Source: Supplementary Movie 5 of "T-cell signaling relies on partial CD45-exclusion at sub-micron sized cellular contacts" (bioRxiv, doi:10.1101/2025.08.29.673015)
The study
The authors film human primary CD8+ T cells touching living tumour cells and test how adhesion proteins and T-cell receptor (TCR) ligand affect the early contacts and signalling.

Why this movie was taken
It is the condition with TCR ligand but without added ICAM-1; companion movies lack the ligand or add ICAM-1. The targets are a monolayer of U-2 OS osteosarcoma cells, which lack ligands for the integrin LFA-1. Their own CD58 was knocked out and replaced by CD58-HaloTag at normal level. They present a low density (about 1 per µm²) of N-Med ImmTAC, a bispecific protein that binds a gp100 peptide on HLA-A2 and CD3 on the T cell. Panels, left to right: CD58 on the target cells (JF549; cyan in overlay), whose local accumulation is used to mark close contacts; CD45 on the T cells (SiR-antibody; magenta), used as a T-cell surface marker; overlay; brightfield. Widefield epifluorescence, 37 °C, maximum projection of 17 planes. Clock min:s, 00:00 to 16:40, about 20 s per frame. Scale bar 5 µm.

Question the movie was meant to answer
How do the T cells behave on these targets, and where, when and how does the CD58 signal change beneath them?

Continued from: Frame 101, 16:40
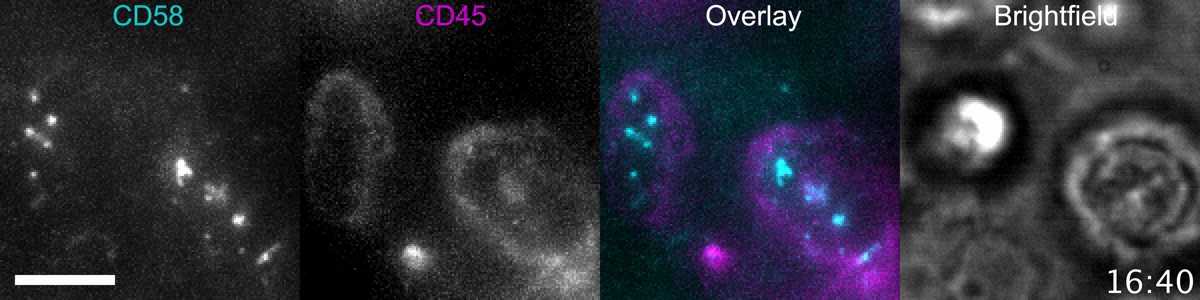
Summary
The T cell adheres to the tumour cell through CD2, which traps mobile CD58 wherever the two membranes come close, so bright CD58 marks close contacts. Sparse ImmTAC can engage TCRs there, but LFA-1 has no ligand to strengthen adhesion.

From 00:00 to 03:20 the cell searches: its CD45-bearing surface spreads and retracts. Its best early contacts hold for about 60–80 s, then nearly all are lost by 02:40. From 03:40 to 06:40 one central accumulation persists and roughly doubles its CD58, but it splits or is replaced by 07:20. After about 09:20 one favoured site within the cell's footprint keeps CD58 to the end, ending only about 1 µm from where it began, while it weakens, fragments and re-forms (10:00, 11:20–13:40, 16:00–16:40). The body shifts, rounds and protrudes around it, probably through actin protrusion and cortical contraction. By 16:40 a row of contacts about 6 µm long remains. A neighbouring T cell also holds several contacts.

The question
On these targets the T cells stay restless, alternating spreading with rounding. CD58 accumulates in compact spots about 1 µm or less across, and in granular clusters and chains, from the first frame. Contact does not build up steadily: total accumulated CD58 falls about eightfold from 00:20 to 02:40, recovers by 05:40, drops by about two-thirds by 10:00 and recovers again by 13:40. The number of spots also swings, from about three to ten. What lengthens is persistence at one site, from about a minute to three minutes (03:40–06:40), then seven (from 09:20). Spots brighten, split and apparently merge within 20 s, without forming a stable, continuous interface.

The movie answers clearly where and when CD58 changes, but only partly how: capture, transport and detachment look alike at this sampling. It does not show TCR signalling, and CD45 has no consistent local dip at bright CD58 spots in projection. Single-cell companions give hints only. With ICAM-1 added at the same ligand density, the T cell holds about 12–27 separate spots after the first two minutes, so separate contacts are not peculiar to targets lacking ICAM-1. Without ligand or ICAM-1, contacts still form as dim, granular clusters, so CD58 accumulation alone does not report ligand recognition.

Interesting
First, the favoured site outlasts its individual contacts from about 09:20. It could be a target hotspot, such as membrane topography or clustered ligand, or a stable T-cell actin structure. I am fairly confident of the site's persistence, not its cause. Labelled ImmTAC, an actin reporter and CD58 photobleaching would separate site renewal from retained molecules.

Second, outlying contacts often fade or hold position without visibly streaming inward (10:20, 15:40). I would not blame this on missing LFA-1 engagement alone: with ICAM-1 and sparse ligand, contacts draw closer but stay separate, whereas with ICAM-1 and a denser ligand they fuse into one central mass by 03:40. Ligand density may therefore control merging. My confidence is moderate, because each companion shows few cells. Tracking CD58 every second across ligand densities, with and without ICAM-1, would test it.

Third, a central CD45 patch overlaps a granular CD58 cluster but not the brightest focus (15:40, 16:40). It could be internalised CD45, a fold or incomplete exclusion. My confidence in any one is low. Lattice light-sheet imaging, with surface CD45 quenched or acid-stripped, would distinguish them.

